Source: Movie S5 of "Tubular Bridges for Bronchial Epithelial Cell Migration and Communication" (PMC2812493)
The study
The authors culture primary human bronchial epithelial cells (EPs) alone, with aortic endothelial cells (ECs) or with lung fibroblasts. They examine long, thin epithelial structures in these cultures using time-lapse light microscopy, staining of fixed cells and treatments affecting inflammatory pathways.

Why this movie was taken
It is part of the description of how these thin structures behave over time. It shows a live EP/EC co-culture; no drug treatment is mentioned. The co-culture medium was a 1:1 mix of epithelial and endothelial growth media with 5% serum. Single panel, inverted microscope, 10x phase lens. No fluorescent marker is used, so colours carry no label information and cell types are not marked individually. The paper calls groups of epithelial cells EP islands, and the caption calls the thin process bearing an epithelial cell a filopodia-like extension. The printed clock runs from 0 h to 6 h; the frame interval is not stated. Scale bar 50 µm.

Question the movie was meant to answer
What happens over time to the epithelial cell, its thin extension and the surrounding cells?

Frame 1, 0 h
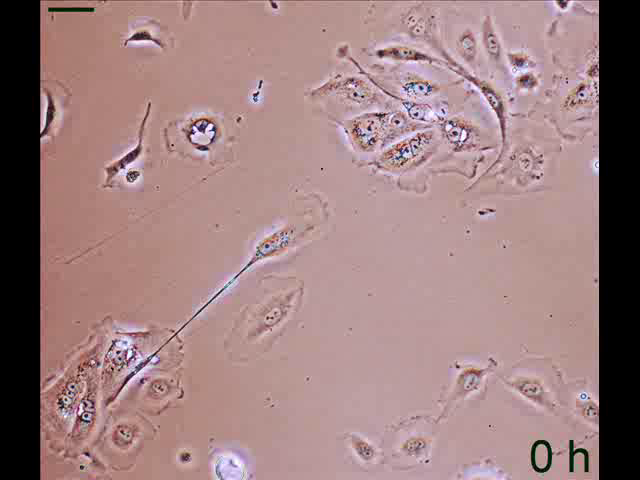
This is a sparse co-culture of primary bronchial epithelial cells and aortic endothelial cells, with much open substrate between the groups. Airway epithelial cells normally hold together through cell-cell junctions. At free edges they crawl by pushing out actin-rich lamellipodia, gripping the substrate and pulling in the rear by actomyosin contraction. The movie asks what becomes of a cell joined to an island by a very long process: whether it moves off, returns or breaks free.

At 0 h, a granular epithelial cell sits at the end of a straight process, whose slender part spans roughly 115 µm back to a compact island and continues over its cells as a thicker, dark stretch. The straightness suggests the process is under tension, with few attachments along its length. On the cell's far side a thin, ruffle-edged lamella spreads away from the island, so the cell is polarised and probably pulling outward. One frame cannot show whether it crawled out and drew a tail behind it, or was carried out by a growing extension.

A second island, toward which the lamella points, has curved, spindle-shaped cells and a slender process ending in a knob. The flat, pale cells nearby may be endothelial, but shape alone cannot prove it.

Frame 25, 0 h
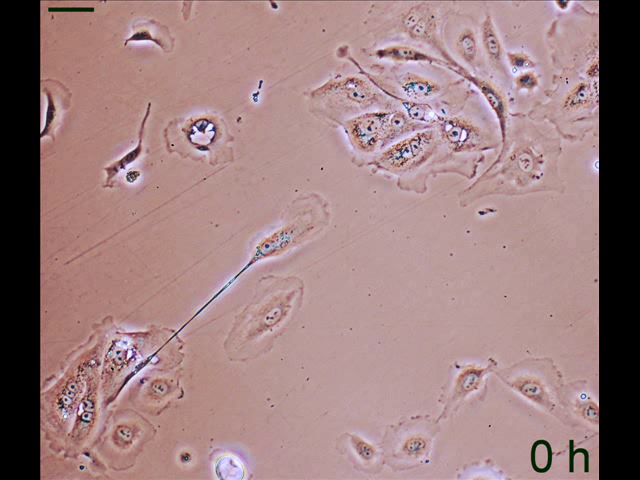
The system has not visibly changed: the clock still reads 0 h, and the epithelial cell, its process and both islands hold the same shape and position. Even the lamellar edges, which normally ruffle within minutes, are unchanged. The opening image is therefore probably being held, so this stillness says nothing about how stable the process is.

The clearer image does firm up the starting anatomy. The cell's lamella is one broad sheet continuous with its body, opposite the process, which supports a front-rear polarity directed away from the home island. The process meets the cell body at a tapered cone, as expected if it is under tension. The flat, pale cell beside it has its own complete margin and no visible contact with it, so the process appears to bridge open substrate without help from that neighbour. The faint, roughly parallel straight lines elsewhere are probably scratches in the dish, not additional cell extensions.

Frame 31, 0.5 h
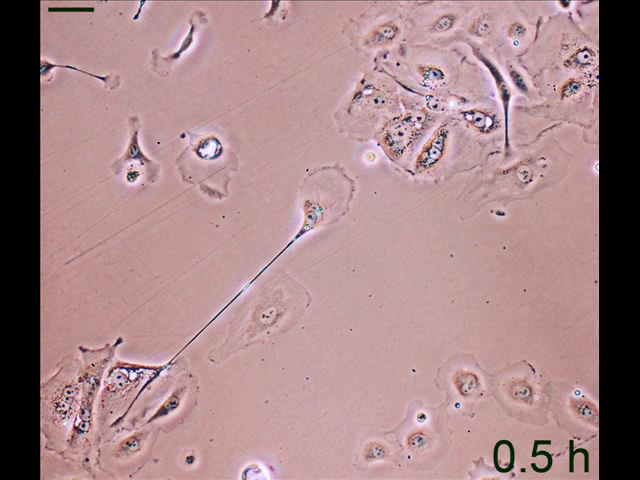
The tethered epithelial cell is crawling away from its home island and lengthening the process behind it. Its body advances about 50 µm, while the exposed process gains roughly 80 µm, staying straight and attached. The home island accounts for the rest: its margin draws back about 35 µm along the strand and uncovers part of it. The cell's lamella widens into a fan, but the front advances less than the body, so the cell becomes more compact. This favours traction by an actin-driven front over a growing process pushing the cell, though neither force is measured. Length added at the cell end probably comes from cytoplasm and membrane drawn into the process; the bright mid-process bead may be a cytoplasmic bulge.

At the home island, the withdrawn cell edge now forms a sharp, concave dark line meeting the process base, as expected if it is under tension.

In the second island, the spindle cell's curved tail is shorter and straighter, and the knobbed process has shortened too. Such processes can therefore retract here within about half an hour. The nearest island cell has also moved about 25-30 µm, partly away from the tethered cell, which is nonetheless gaining on it. The pale cell has elongated close beside the tether, without clear contact.

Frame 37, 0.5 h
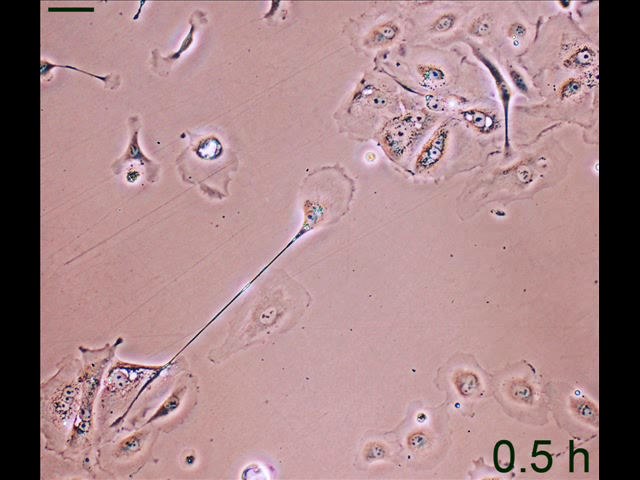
The system shows no visible change: the clock still reads 0.5 h, and the tethered cell's lamellar edge, the mid-process bead and the second island's retracted tails all hold the same shape and position. Ruffling edges rarely stay this still, so the same image is probably being held again. The stillness therefore says nothing about whether the cell has paused or the process has stabilised. If the movie keeps advancing in such steps, brief retractions or pauses between images would go unseen.

The held view does show how the load is probably carried. The slender process is about 190 µm long and runs straight to the island edge, where it meets both the taut cell margin and the thick, dark stretch lying over the island cells. The pull may thus be shared between these structures, although phase contrast cannot show whether junctions, substrate adhesions or both hold the base. The lamella still has open substrate between it and the second island, so contact with that island cannot explain the outward advance so far.

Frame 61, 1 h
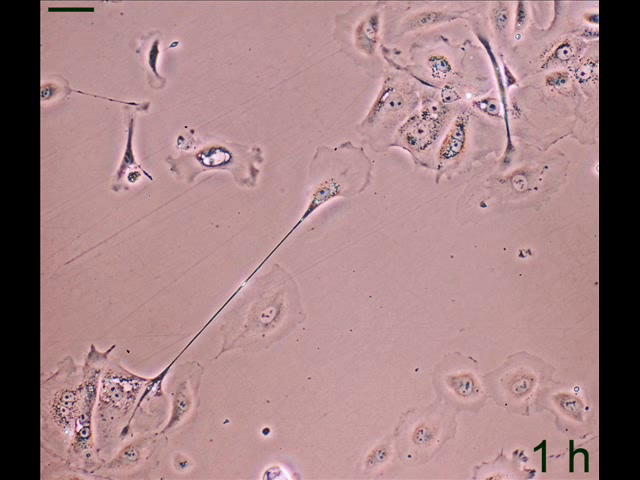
The tethered epithelial cell keeps crawling outward, more slowly than before. Its body advances about 30 µm, against about 50 µm in the previous half hour, and its lamella moves a similar distance toward the second island. The slender process gains roughly 35 µm and stays straight. The mid-process bead barely moves, and about two thirds of the new length appears between bead and cell. This fits the cell drawing out its own rear, with the longer, tapered cone feeding material into the process, better than growth from the island or uniform stretching.

At the home island, the base has become a dark, triangular junction with a more bowed cell margin beside it, consistent with continued pull. The base has slipped back about 10 µm, which supplies the remaining length, so its anchorage holds but is not rigid.

The lamella is now probably within about 15 µm of the second island, without clear contact. The pale cell has spread up to the tether, but the tether does not bend there, so it still shows no sign of relying on that cell for support.

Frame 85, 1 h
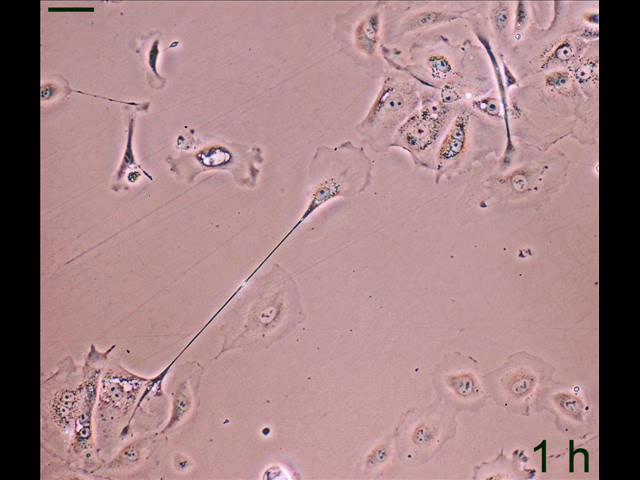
The system shows no visible change: the clock still reads 1 h, and the tethered cell's lamella, the mid-process bead and the bowed margin of the home island all keep the same shape and position. As at earlier time points, the same image is probably being held, so this stillness does not mean that the epithelial cell has paused or that its process has stabilised.

The held view does show that long, thin processes are not unique to this cell. Well away from both islands, another cell has a slender, beaded process roughly 90 µm long, which ends in a small foot close to the tip of a spindle-shaped cell. That process could also be a drawn-out rear or an outgrowing extension, and this single view cannot tell which. The tethered cell's front still appears separated from the second island by a narrow gap, so whether they will join remains open.

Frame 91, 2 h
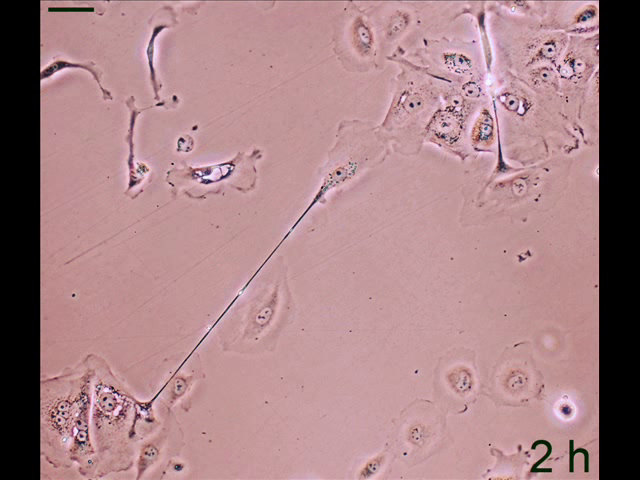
The tethered epithelial cell has probably reached the second island: its lamella now meets the thin margin of an island cell, with no clear gap, although phase contrast cannot show whether junctions have formed. Its body advanced only about 30 µm in this hour, roughly half the earlier rate; early contact inhibition or rising tether load could explain this.

The process now gains length about equally at both ends, growing from about 230 to 280 µm. At the home island, the base has drawn back about 30 µm, and the thick stretch over the island cells has shortened by a similar amount while its inner tip stays nearly in place. That stretch is probably contracting or thinning into the process. Several beads now dot the still-straight process, perhaps cytoplasm gathering as it thins.

At the second island, the thick spindle has become a bright bulge and a slender, straight strand with a triangular foot at a pale cell. Similar taut processes can therefore form from elongated cells here. Elsewhere, a flat cell's place is taken by a single round, bright cell, which may be entering mitosis, though detachment is possible.

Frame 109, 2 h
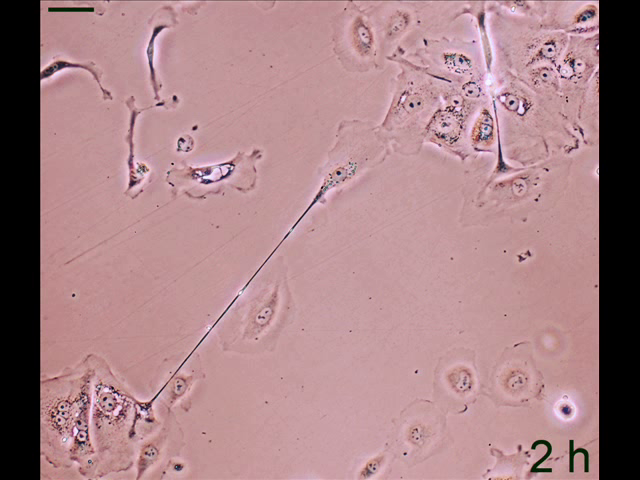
The system shows no visible change: the clock still reads 2 h, and the tethered cell's lamella, the beads along its process and the drawn-back base at the home island all keep the same shape and position. The same image is probably being held again, so this stillness cannot show whether contact with the second island has halted the epithelial cell or whether the process has stopped lengthening.

The held view does offer a comparison between processes. Away from the islands, one cell bears a thicker, uneven process with small side protrusions, joined at a sharp angle to a fine strand that ends near the tip of a spindle-shaped cell. That outline suggests attachment to the substrate at several points. The tether instead runs straight past the pale cell without a kink, which still fits a strand under tension held mainly at its two ends, though tension is inferred from shape alone.

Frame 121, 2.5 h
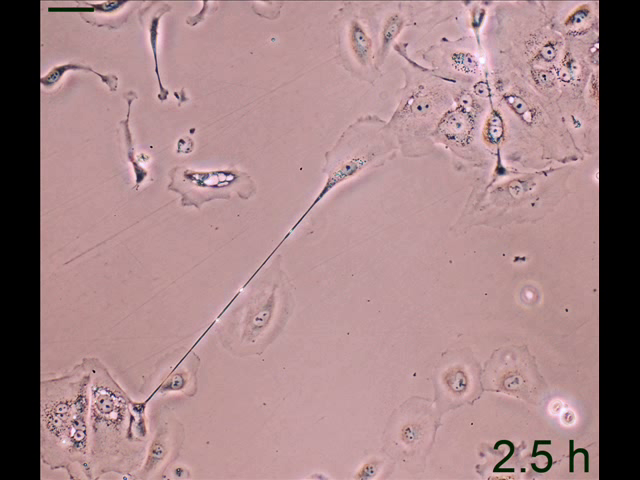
The tethered epithelial cell has slowed further: its body advances only about 10 µm, and its lamella shares a broader border with the second island. This fits contact restraining migration, though tether load could also contribute. The process still lengthens slightly, to roughly 295 µm, mostly at the cell end, as its home-island base shifts back by only about 5 µm. The bead nearest home appears about 10-15 µm closer to the cell while the others barely move, so these bulges may be mobile cytoplasm rather than fixed attachments.

At the second island, a compact cell formerly beside the taut strand now lies in line with it, and dark strand segments meet both its ends. It may have been pulled in or attached, but overlap remains possible. The foot beyond it stays put as the bright bulge shifts away.

Elsewhere, the fine strand linking two processes has gone, leaving a small, separate remnant nearby. Thin connections can therefore fail here, while the tether persists. The rounded cell has become a pair of round, bright bodies pressed together, as expected for a cell in late division, so the culture is proliferating as well as migrating.

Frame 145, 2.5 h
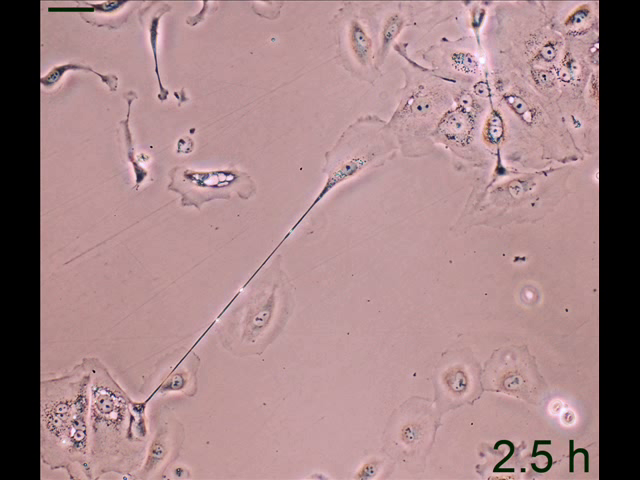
The system shows no visible change: the clock still reads 2.5 h, and the tethered cell's lamella, the beads on its process and the base at the home island all keep the same shape and position. The same image is probably being held again, so this stillness cannot show that contact has stopped the epithelial cell or that the tether has stabilised.

The held view does refine the anatomy of the home end. The process runs into a small, dark triangular body, from which two short, thick legs reach about 40 µm along the island's edge. This forked base probably spreads the tether's pull over more than one attachment. It could be the remaining tail of the tethered cell or a separate, contracted island cell, and phase contrast cannot separate these. Just outside the island, the process crosses the thin margin of a small cell without bending, so that cell shows no sign of bearing load.

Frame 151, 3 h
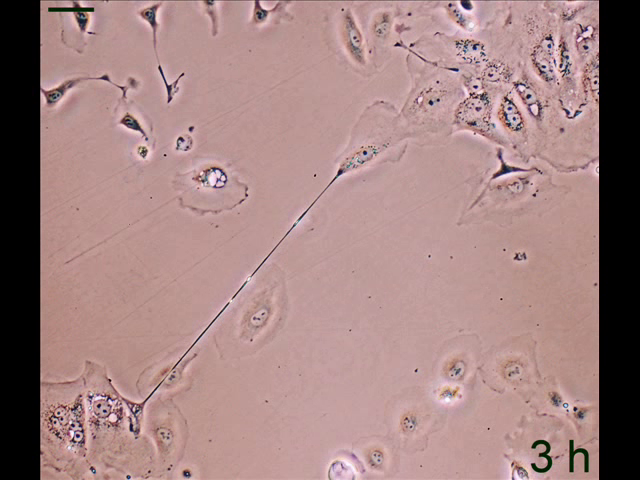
The tethered epithelial cell has picked up speed despite touching the second island. Its body advances about 25 µm, against 10 µm in the previous half hour, so my suggestion that contact was restraining it now looks weak. It is probably still pulling with its lamella while moving in beside the island cells. The straight process reaches about 330 µm, and its home base stays put. The cell's long rear cone has become a short, dark triangle, so the cone has probably been drawn into the process. The beads move toward the cell by different amounts, and those nearest home draw closer together, which supports mobile cytoplasm over fixed attachments.

At the second island, the taut strand has parted. Its foot remains as a three-pointed body with a short stub, separated from the island by bare substrate, while the compact binucleate cell now lies farther back among its neighbours. Breakage or release under tension is likely, but the moment of parting was not captured. The main tether persists.

Elsewhere, the round pair has flattened into two small, separate cells, completing a division within about two hours of the parent's last flat view.

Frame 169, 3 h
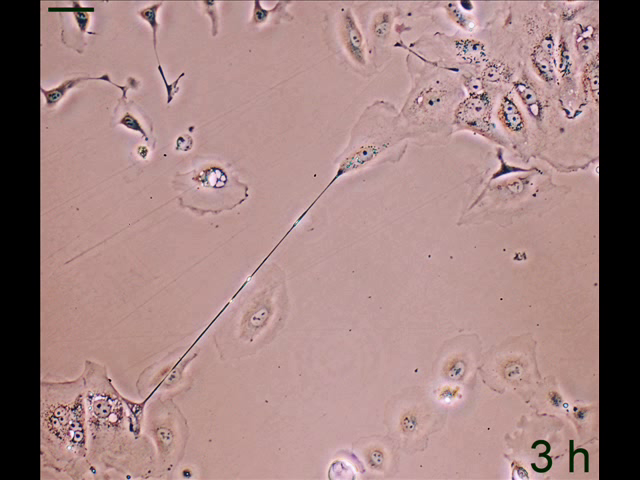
The system shows no visible change: the clock still reads 3 h, and the tethered cell's lamella, the beads on its process and the home base all keep the same shape and position. The same image is probably being held again, so this stillness cannot show whether the epithelial cell has paused or its tether has stabilised.

The held view does show that the small cell just outside the home island now lies beneath the process, its long axis roughly parallel to it. The process crosses that cell's nuclear region without a kink, so the cell still shows no sign of holding or deflecting it. The cell may be aligning along the strand, but chance overlap is equally possible. At the far end, a margin remains visible where the tethered cell's lamella meets the second island, so contact has not obviously become seamless integration.

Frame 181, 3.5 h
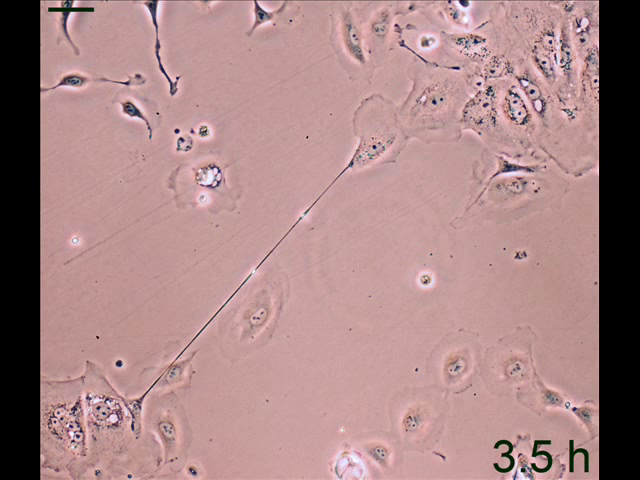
The epithelial cell is still drawing out its tether while spreading beside the second island. Its body advances about 10 µm, half the previous gain, and the process reaches roughly 340 µm, still straight and attached at the home base. The cell has become broader and less spindle-shaped, with its granules spread more widely. It is probably flattening as it settles against its neighbour, although their margin remains visible.

Of three beads on the process, two remain, each shifted about 10 µm toward the cell. The third has probably merged with its neighbour or flattened, which again fits mobile cytoplasm. The small cell beneath the home end has slid partly out from under the strand without bending it, so its earlier alignment was probably chance overlap.

Elsewhere, a cell body has moved about 25 µm toward the tip of its own process, which has straightened and shortened. That process probably acts as an anchored leading process, unlike the tether trailing behind the epithelial cell.

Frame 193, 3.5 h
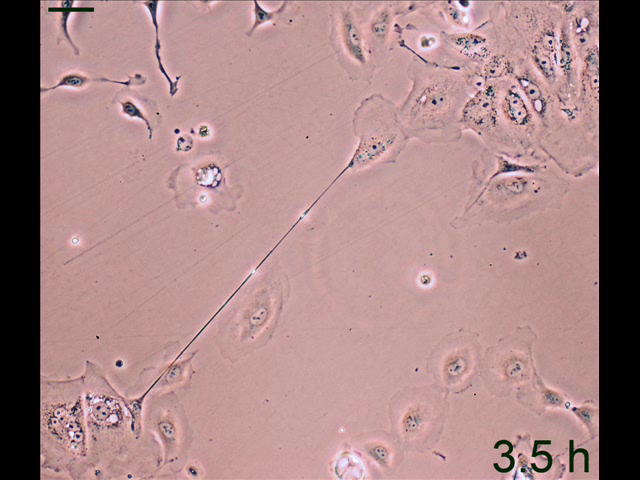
The system shows no visible change: the clock still reads 3.5 h, and the tethered cell's lamella, the two beads on its process and the home base all keep the same shape and position. The same image is probably being held again, so this stillness cannot show whether the epithelial cell has paused or its tether has stabilised.

The held view does show how the cell is now arranged. Its broadest lamella spreads into open substrate beside the second island, at an angle to the tether, while its border with the neighbouring cell is only a short stretch of one flank. Epithelial cells in other cultures often suppress protrusion where they touch and extend it at free edges. A similar redirection could explain how this cell kept advancing after contact, though one view cannot show where the edge is actively protruding.

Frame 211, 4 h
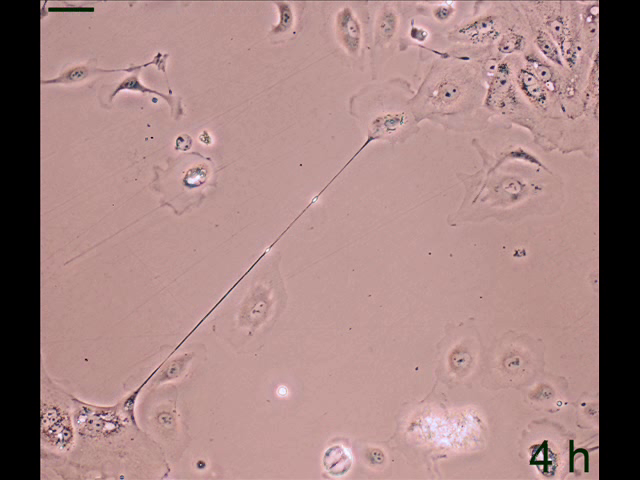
The epithelial cell has accelerated again, so my suggestion that it was settling against its neighbour looks wrong. Its body advances about 30 µm, matching its second half hour, and has become compact behind a broad lamella. The lamellar front moves less, about 20 µm, which fits contraction bringing the body forward behind gripping protrusions. The neighbouring cell shifts about 15 µm the same way, and a binucleate cell deeper in the second island about 30 µm. The tethered cell is still closing on its neighbour, so it may be moving with the island, or even being pulled if junctions have formed, but it is not simply carried.

The tether reaches about 370 µm, still straight. Its home base does not draw back; if anything it is pulled slightly toward the cell, so the new length comes from the cell end. Both beads travel toward the cell, the one nearer home farther (about 30 against 20 µm), consistent with cytoplasm moving along, or carried by, a stretching strand.

Elsewhere, a spindle cell's long process has disappeared, leaving a small foot-like remnant near its former course; retraction or detachment is likely. The tether persists.

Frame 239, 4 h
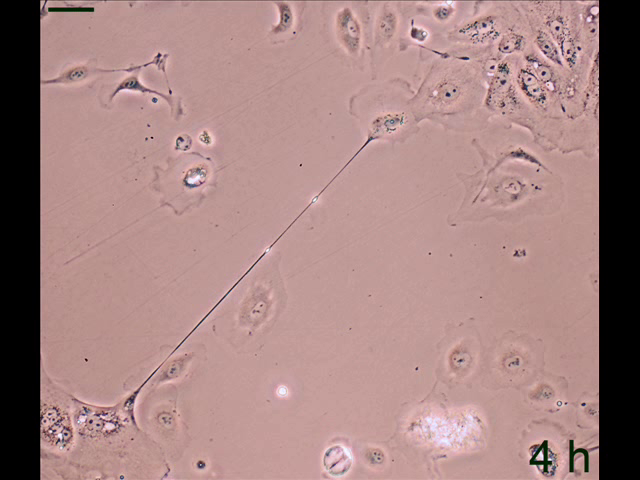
The system shows no visible change: the clock still reads 4 h, and the epithelial cell, both beads on its tether and the home base all keep the same shape and position. The same image is probably being held again, so this stillness cannot show whether the latest advance has ended or the tether has stabilised.

The held view does show that the tether is not uniform. It looks thicker and darker over the roughly 220 µm between the home base and the nearer bead, and finer over the remaining 170 µm or so to the cell. Cytoplasm is probably distributed unevenly along the strand, with the fine stretch drawn out most recently, although a difference in focus could also change its apparent thickness. The pale cell's tip reaches the strand near that bead, but the strand does not bend there, so contact does not establish mechanical support.

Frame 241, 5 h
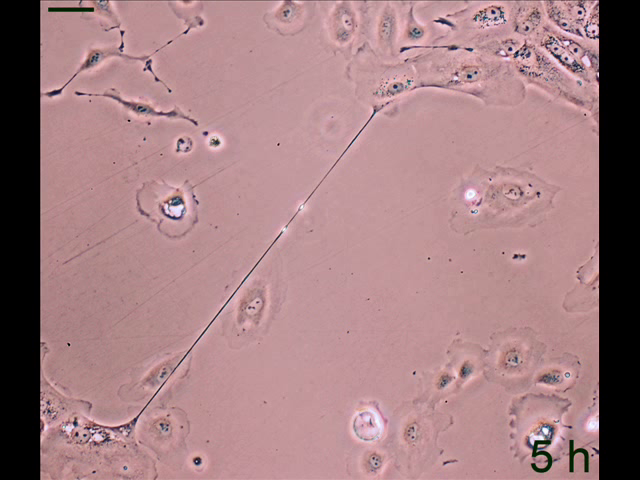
The epithelial cell is still drawing out its tether, now roughly alongside its neighbour in the second island. Its body advances about 40 µm in this hour, more slowly than before, while the neighbour shifts about 30 µm on a somewhat different heading, so their nuclei move slightly apart. Their lower margins now form one smooth, concave dark edge running into the tether, so they may share the load across a common actin cable, though junctions are not visible.

The tether reaches about 420 µm, still straight, with its home base yielding about 25 µm and its cell end advancing a similar amount. The forked base has become a pulled-out corner of the island margin. The tether also lies farther across the pale cell without bending, which argues against support there.

The two beads approach each other, from about 75 to 30 µm apart, as the one nearer the cell falls back. If they are the same beads, stretching alone cannot explain this; mobile cytoplasm can, weakening my suggestion that the strand simply carried them.

Beside the second island, the severed strand's foot has gone from the pale cell, where a small, bright round body now sits, so the fragment may have rounded up. Elsewhere, two small, adjoining cells lie where one flat cell had been, probably after division, although mitosis was not captured.

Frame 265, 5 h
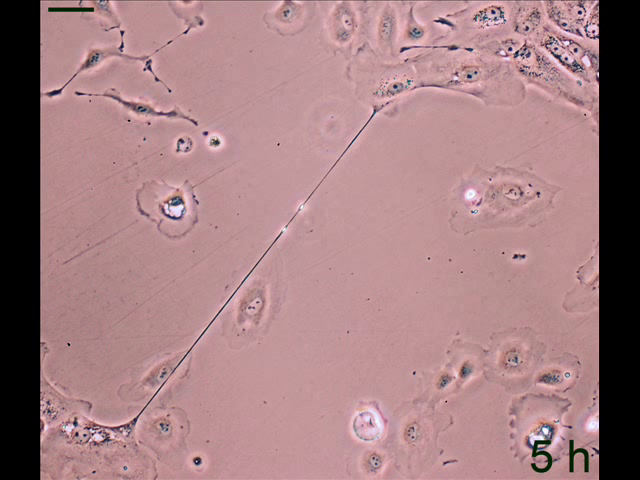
The system shows no visible change: the clock still reads 5 h, and the epithelial cell, the two beads on its tether and the pulled-out corner at the home island all keep the same shape and position. The same image is probably being held again, so this stillness cannot show whether the epithelial cell has paused or its tether has stabilised.

The held view does refine how material is spread along the tether. The strand is dark and relatively thick where it leaves the epithelial cell, thins over the roughly 130 µm toward the nearer bead, and is thick again from the beads to the home island. My earlier idea that the whole fine stretch was the newest part now looks too simple, because material just leaving the cell would lie in this thicker segment. The cell is probably still feeding cytoplasm into its end, which thins as the strand is stretched, although focus could exaggerate the difference.

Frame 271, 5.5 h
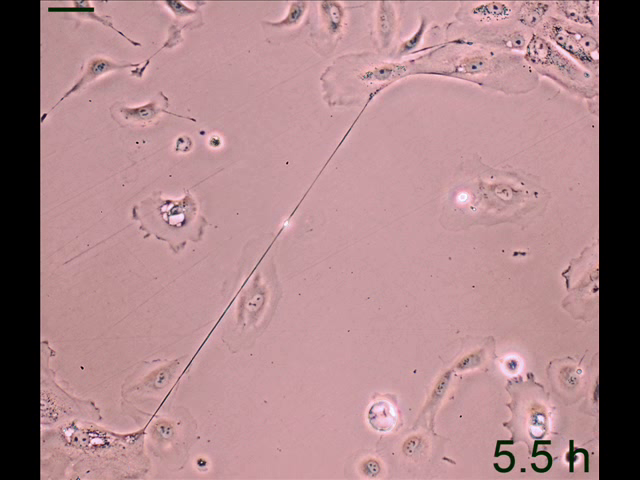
The epithelial cell has turned and now crawls mostly across the line of its tether, so it adds only slightly to the tether's length while spreading a broader lamella into open substrate. Its body moves about 20 µm and its lamella fans out on the flank away from its neighbour, which shifts only about 10 µm, so the two are not moving as one rigid unit. Their smooth concave lower edge persists, consistent with shared tension.

The tether reaches roughly 435 µm. Its home base slides about 15 µm, mostly sideways along the island, and the strand shifts with it yet stays straight across the cells it crosses, strong support for few attachments along its length. Only one bead remains, near where the two had been converging. They have probably merged, as mobile cytoplasm in a thin tube could.

Elsewhere, a flat cell has become round and bright within half an hour, probably entering mitosis, though detachment or death is possible. The presumed daughter pair beside it has elongated, as expected if they are spreading after division.

